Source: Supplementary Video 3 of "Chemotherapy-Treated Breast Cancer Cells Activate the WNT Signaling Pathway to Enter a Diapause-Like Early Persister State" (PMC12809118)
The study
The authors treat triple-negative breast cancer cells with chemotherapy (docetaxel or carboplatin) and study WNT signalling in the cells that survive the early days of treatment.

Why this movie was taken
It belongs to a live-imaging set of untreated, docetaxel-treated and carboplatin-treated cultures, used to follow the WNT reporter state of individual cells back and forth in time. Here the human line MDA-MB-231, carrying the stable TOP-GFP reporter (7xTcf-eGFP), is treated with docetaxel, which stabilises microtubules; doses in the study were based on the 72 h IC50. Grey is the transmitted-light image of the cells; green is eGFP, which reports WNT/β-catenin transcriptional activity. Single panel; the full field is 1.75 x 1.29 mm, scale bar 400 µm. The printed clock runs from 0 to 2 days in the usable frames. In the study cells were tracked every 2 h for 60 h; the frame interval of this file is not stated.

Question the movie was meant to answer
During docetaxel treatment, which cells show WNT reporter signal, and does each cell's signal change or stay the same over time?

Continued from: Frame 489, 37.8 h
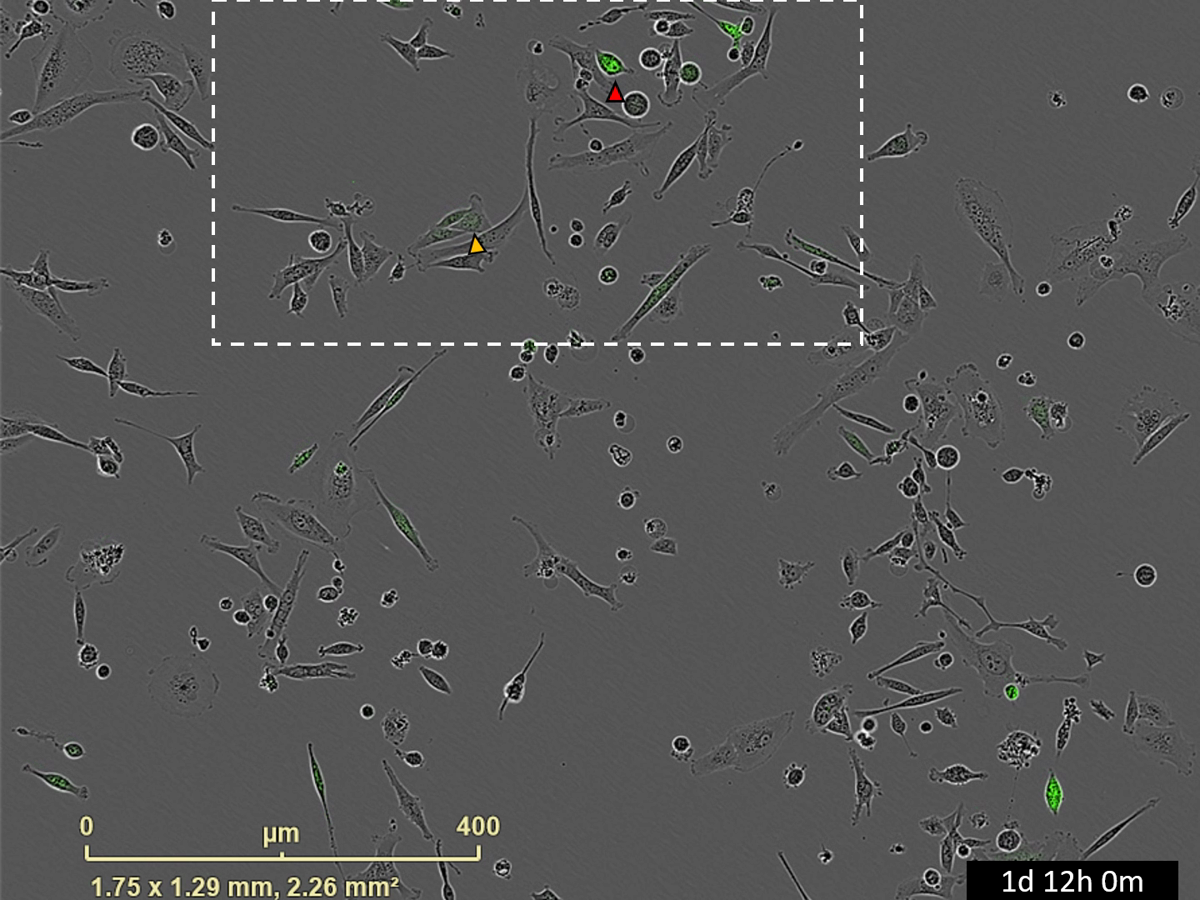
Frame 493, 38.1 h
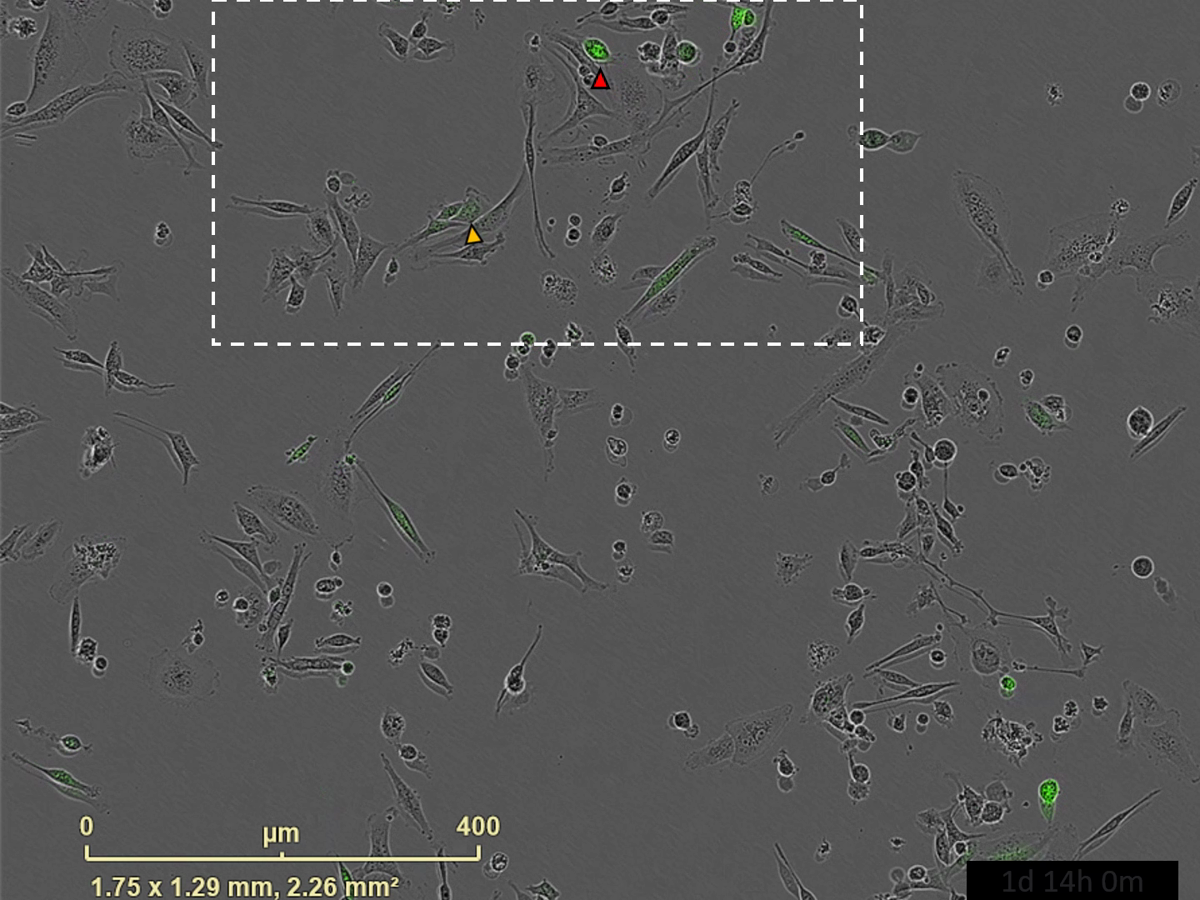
WNT-active cells are again becoming round or compact with strong eGFP, so reporter activity does not spare them from the rounding seen under docetaxel. By 38 h on the printed clock, the bright spindle-shaped cell near the dense group has a round body, probably entering mitosis. Its dim tail may be a trace of another time point, since blended images double many outlines here. Near the upper box edge, another bright cell also becomes more compact.

The first marked cell is still a single bright oval, so its respreading after rounding is slow. The three products of the second marked cell remain distinct and all carry eGFP, which strengthens the case for a multipolar division. Below the box, the slender product of the earlier three-way division has become ragged and granular while keeping its signal, so WNT activity may not be saving it.

The large, round reporter-negative neighbour of the first marked cell has apparently flattened into one broad cell, suggesting slippage after only a short rounding. Another broad negative cell, farther from the box, rounds. Negative cells above the bright rounding cell shrink and bleb into clustered bodies, probably dying, while their WNT-active neighbour remains intact, though one such contrast cannot show protection.

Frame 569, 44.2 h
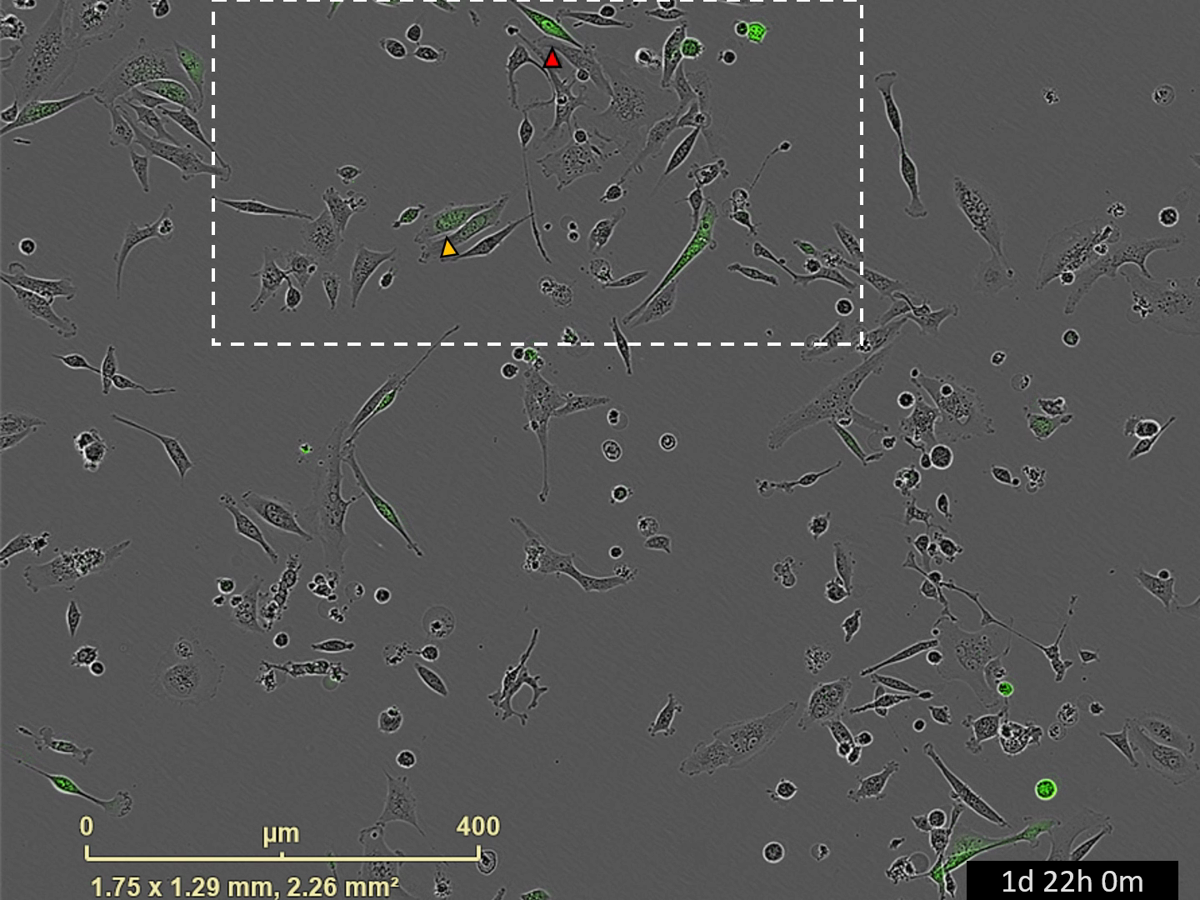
WNT activity is persisting in followed cells and becoming detectable in more adherent cells, but not every WNT-active cell survives. The marked cell that had rounded respreads by 42 h on the printed clock and is a single bright spindle at 46 h with unchanged total eGFP and no obvious sister, which supports slippage with its reporter state kept. The other marked cell's three products are separate at 40 h; by 42 h one small cell moves off while another is no longer distinct from the broad one, perhaps by fusing back. The broad cell and the lower cell beside it, which had gone dark after its long rounding, both brighten while flat by 46 h. So does the faint, spread cell near the dense group. Thickening cannot easily explain these, so reporter output is probably rising. Several adherent cells in a loose group outside the box also become positive.

Below the box, the slender product of the early three-way division breaks into blebbed fragments by 40 h and stays a small bright remnant, while its large sister remains an intact WNT-active spindle. WNT activity did not prevent that death.

The bright cell near the dense group is elongated again at 40–42 h and only then round at 44–46 h, so calling it mitotic at 38 h was premature. Beyond the box, a faintly positive cell rounds at 42 h, shows two bodies at 44 h and is two spindles still joined by 46 h, probably a division not yet finished.

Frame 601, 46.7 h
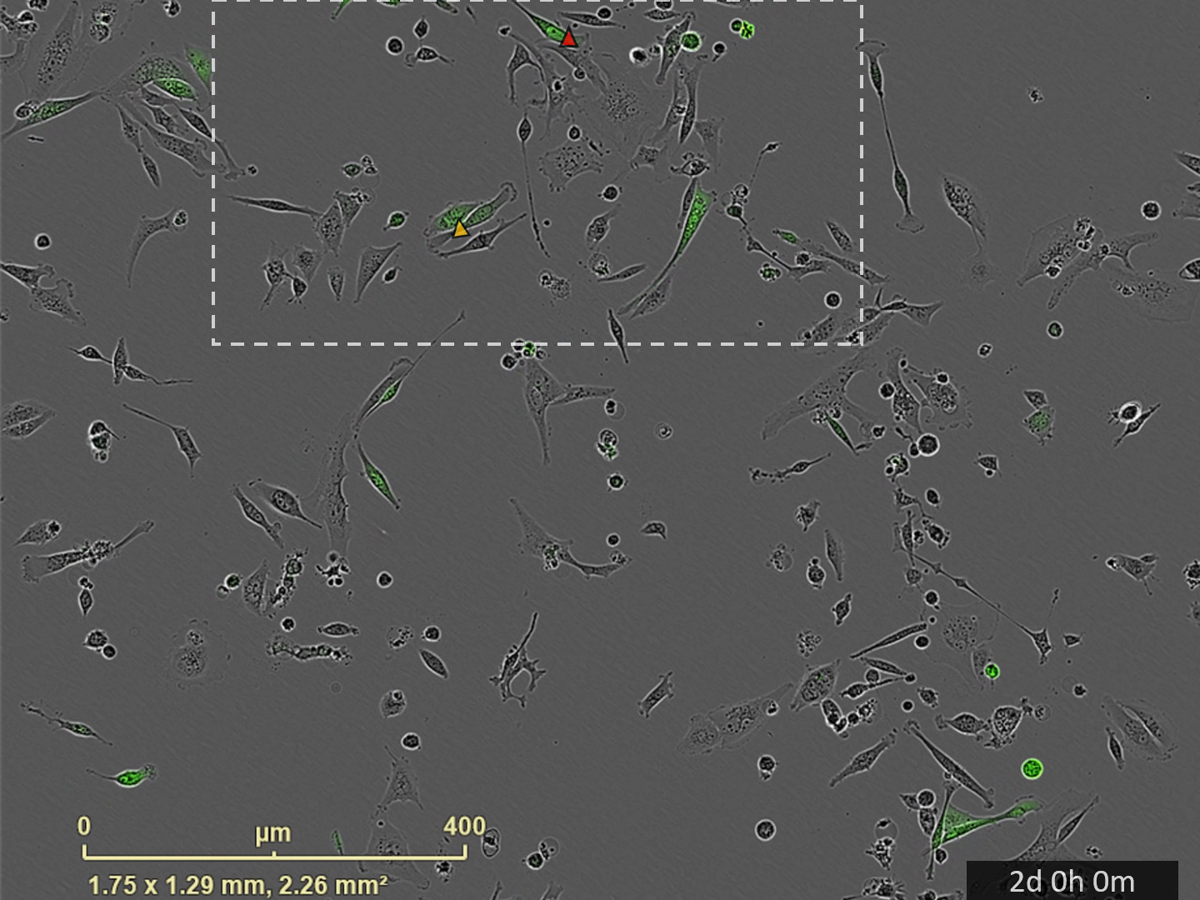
WNT activity persists in the followed cells between 46 and 48 h on the printed clock, a single 2 h sampling step. The first marked cell stays a bright, single spindle beside reporter-negative neighbours, and no sister has emerged, which further supports slippage with its reporter state kept. The other marked cell remains flat and clearly lit, as does the cell pressed against it, so their recent gain in eGFP is not a passing fluctuation.

Shape still varies among WNT-active cells. The small positive cell that split from the second marked cell's division rounds, so related cells with the same reporter history can already differ in fate. The broad positive cell near the dense spindle group shortens and looks brighter, where thickening may contribute. One positive round cell near the upper box edge stays intact while its bright neighbour becomes more lobed. That may be early death or mitotic exit, since blebbing has preceded both here. Below the box, the remnant of the dead WNT-active daughter has gone.

Blebbed negative clusters persist, and one round body gives way to a blebbed one with trace signal, possibly autofluorescence. WNT activity therefore survives two days of docetaxel in these cells, but their survival does not show that it protects them.

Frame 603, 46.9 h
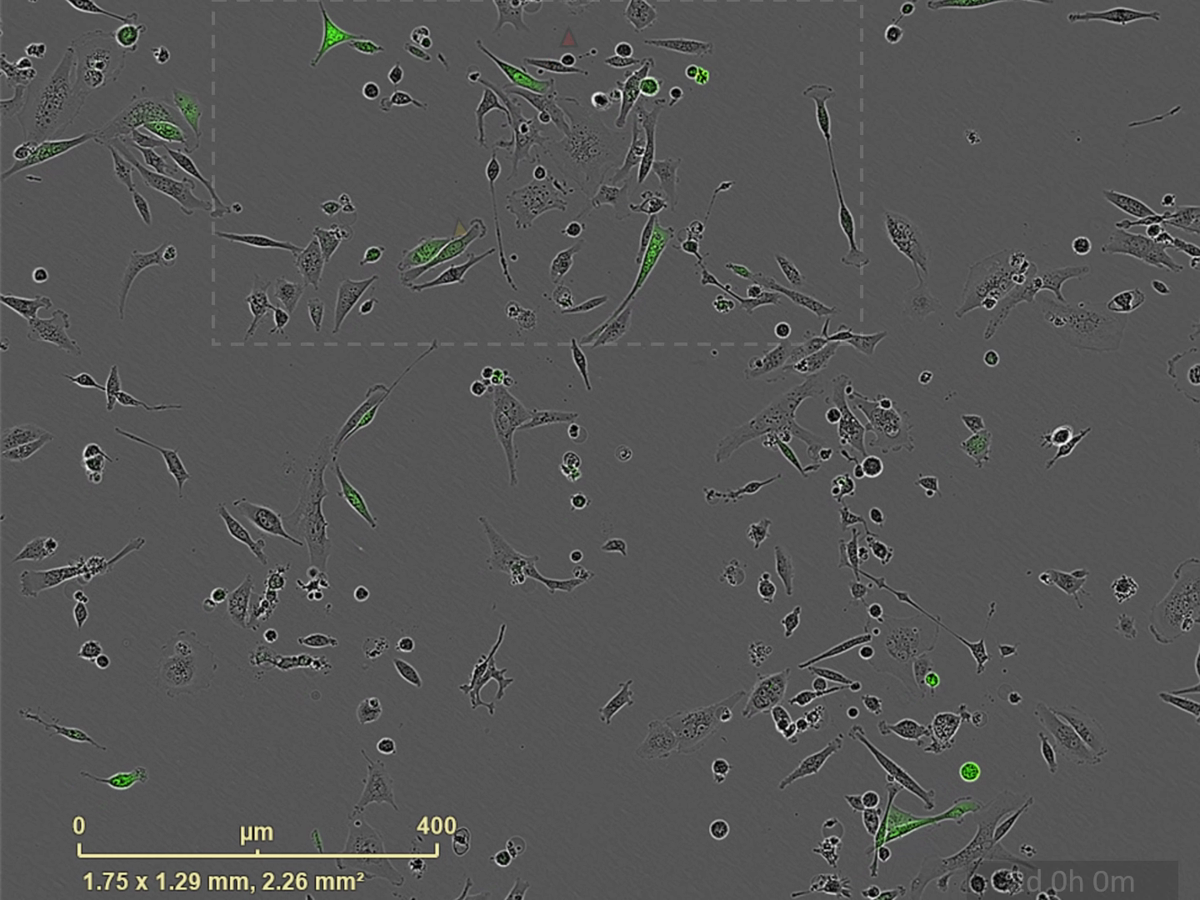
The cells are still in their 48 h state: every spindle, rounded cell and blebbed cluster keeps its shape relative to its neighbours, and eGFP is unchanged. Their apparent inward movement is the view zooming out, since the scale bar shortens while the clock, last clearly 2d 0h 0m, and the arrowheads fade. This interval adds nothing about how stable WNT activity is.

The wider view does bring in more of the surviving population. A star-shaped, adherent cell above the marked pair carries some of the strongest eGFP visible, beside a dimmer short spindle, and a weakly positive round cell lies near the loose group outside the box. Strong reporter output at two days therefore does not require rounding, and it extends beyond the followed cells. The star-shaped cell's history lay outside this view, but the study's companion recording of the same field shows it as a spindle with no detectable eGFP through 24 h, first lit at 26 h and then steadily brighter. It is thus a gain, not persistence. The same recording shows the brightest round cell of the starting culture staying round to 16 h, then blebbing and breaking up by 20 h, so the strongest starting signal did not secure survival.

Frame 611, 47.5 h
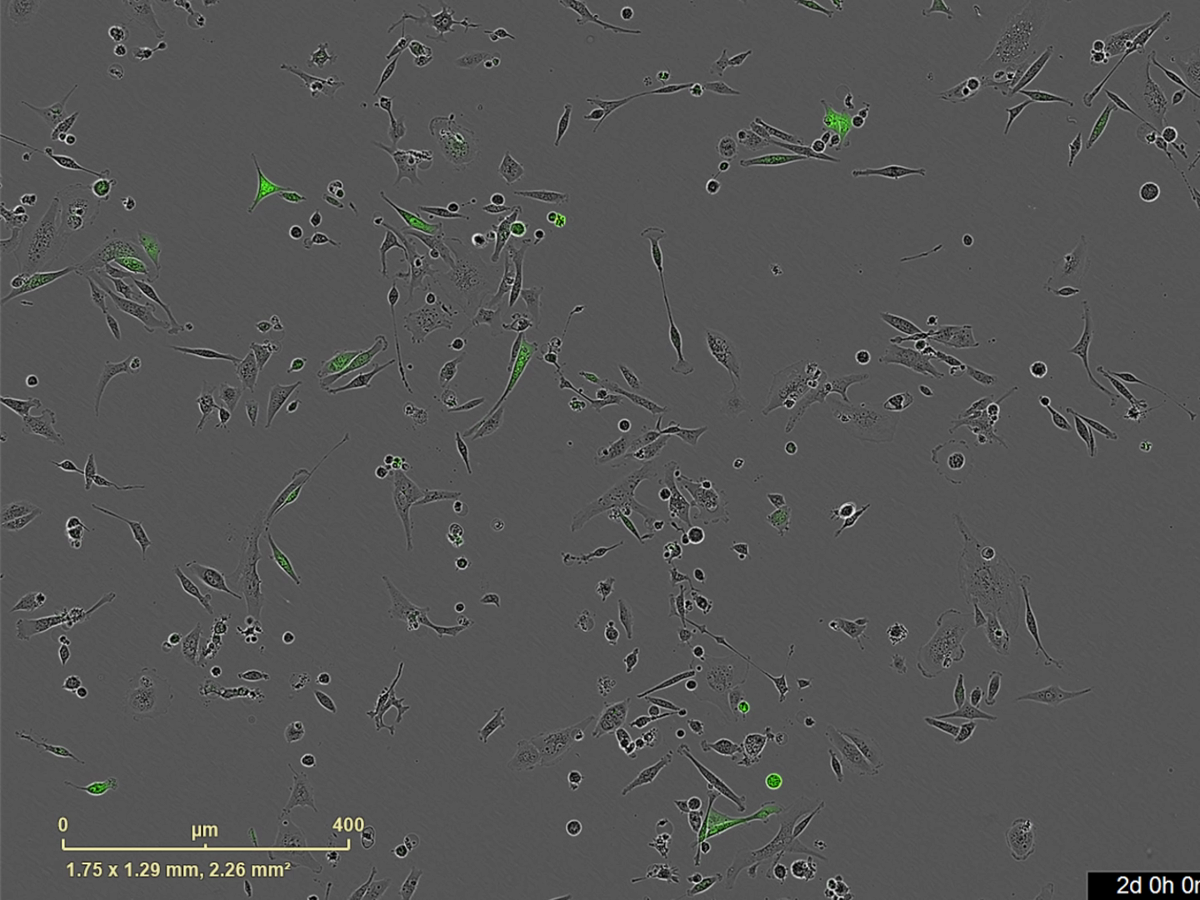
The cells are still in their 48 h state: the clock reads 2d 0h 0m, their shapes and eGFP levels hold, and their apparent movement is further zooming out. This interval adds nothing about stability, but the nearly full field puts the followed cells in context.

WNT-active cells remain a scattered minority. They include a very bright, irregular cell among round neighbours in the upper part of the field, weaker spindles nearby, and, near the dense spindle group, the bright, widely spread cell and the round cell that had been positive from the start. Reporter-negative cells surround most of them, and many of those are intact and adherent, so detectable WNT activity is not required to survive two days of docetaxel. Patchy signal in shared medium again suggests differences between cells in pathway or reporter output.

A broad, flat cell above the dense spindle group carries faint, granular signal; it may have slipped from mitosis and become polyploid, but its nuclei cannot be resolved. The newly visible positives have no history in this view. The companion recording of this field shows no detectable signal at 20 h where the very bright irregular cell later lies, and faint signal by 24 h, which favours a gain there; the others stay unassigned.

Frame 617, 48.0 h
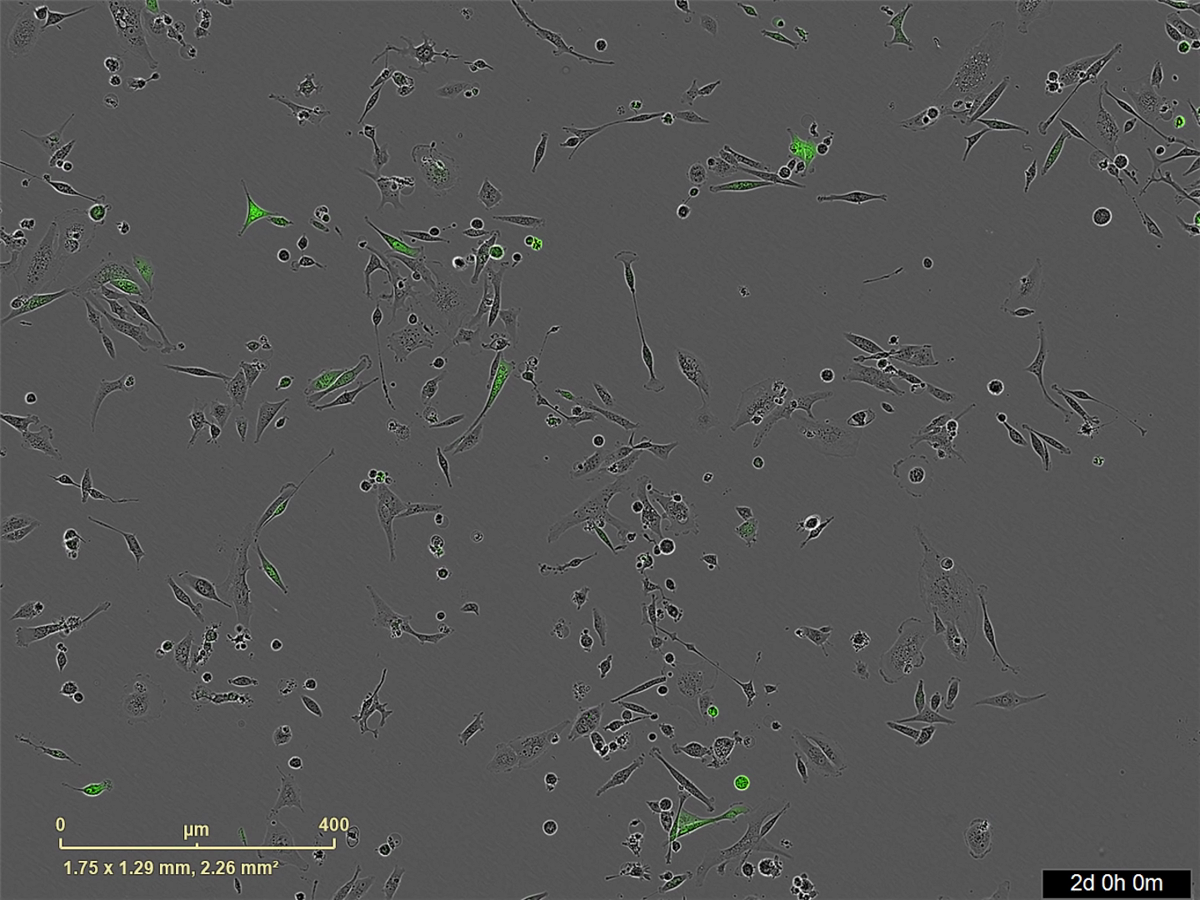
The cells remain in their 48 h state. The clock holds at 2d 0h 0m, their shapes and eGFP do not change, and the zoom-out ends, so this interval adds nothing about the stability of WNT activity.

The full field adds a few reporter-positive cells, flat and round, along the upper margins, while most cells stay negative, both intact and blebbed. WNT-active cells are thus still a minority, but the eGFP-positive area of the field is about seven times that of the starting image, so output has clearly risen, whether in old positives or new ones.

One striking pair beyond the box has two cell bodies joined by a long, thin thread, each with a fan-shaped lamella at its far end. These are the daughters of the faintly positive cell that rounded at 42 h and showed two bodies at 44 h. They now span about 200 µm and still have not separated at least 4 h after dividing. They are probably pulling apart before abscission, with docetaxel-disturbed chromosome segregation a possible cause of delay, though untreated cells of this line can also trail long threads. Both carry at most faint eGFP.

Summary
Β-catenin with TCF drives eGFP from the reporter, while docetaxel stabilises microtubules and disturbs mitosis. At 0 h, a small minority of cells were WNT-active, mostly round but including one bright spread cell, and most were reporter-negative. From 2 to 16 h, some round cells stayed round for many hours, some respread singly, suggesting slippage, and several became lobed and split into two or three cells, which fits the multipolar division low docetaxel doses cause in this line (PMC10602348). One WNT-active cell gave three products at 8 h. Weak eGFP dimmed as cells flattened or divided, partly because it was thinned and shared. From 20 h, eGFP returned in all three products and rose in other weak positives and in some unlit adherent cells. The marked spread cell became a spindle, rounded at about 32 h and was a single bright spindle again by 42–46 h. A second positive cell rounded at 32 h and gave three positive bodies. At 48 h, WNT-active cells were more numerous but still a minority, among many intact reporter-negative survivors and blebbed clusters.

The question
Largely answered for reporter signal. It appears in scattered round, spindle and flat cells, and its area rises about sevenfold from 0 to 48 h (compare the two full fields). Three patterns occur. The first marked cell kept its total eGFP within about 20% from 0 to 46 h (see 0, 14, 32 and 46 h), so state can persist. The second marker follows two neighbours: the round cell went dark on flattening at 16–18 h and was lit again by 42–46 h, while its neighbour dimmed by 14 h and rose to more than twice its starting total by 32 h, so signal can fall and recover. Finally, cells with no detectable signal became positive: one of two sister spindles below the box from about 20 h and, in the companion recording of this field, the star-shaped cell from 26 h. Gain from below the display threshold is therefore shown; a truly silent start is not. In the untreated recording the positive area rose only about 2.4-fold while the culture grew much denser.

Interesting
First, a WNT-active cell divided into three at 8 h. The products lost detectable eGFP and then all regained it; one stayed a positive spindle to 48 h, while the slender one fragmented by 40 h. Multipolar division gives daughters unequal chromosomes, and loss of DNA often kills more than 24 h later (PMC10602348), so chromosome content may decide fate where WNT state is shared. The companion recording also shows the brightest starting cell dying by 20 h. I am confident of the lineage and less so of the cause. A chromatin marker would test it.

Second, late brightening was large, over tenfold in a cell near the dense group while it stayed spindle-shaped, yet the first marked cell's total stayed flat. One or two missed divisions without dilution would give only two- to fourfold, so a rise in WNT output in some cells is likely, though displayed intensity may not be linear. A destabilised reporter, a TCF-site-mutant reporter and β-catenin inhibition would decide.

Third, at 48 h the daughters of a division at 42–44 h were still joined by a long thread, each with a fan-shaped lamella. This may be delayed abscission around trapped chromatin. I am confident they are sisters, but not that docetaxel causes the thread. DNA, tubulin and midbody markers in treated and untreated cells would decide.

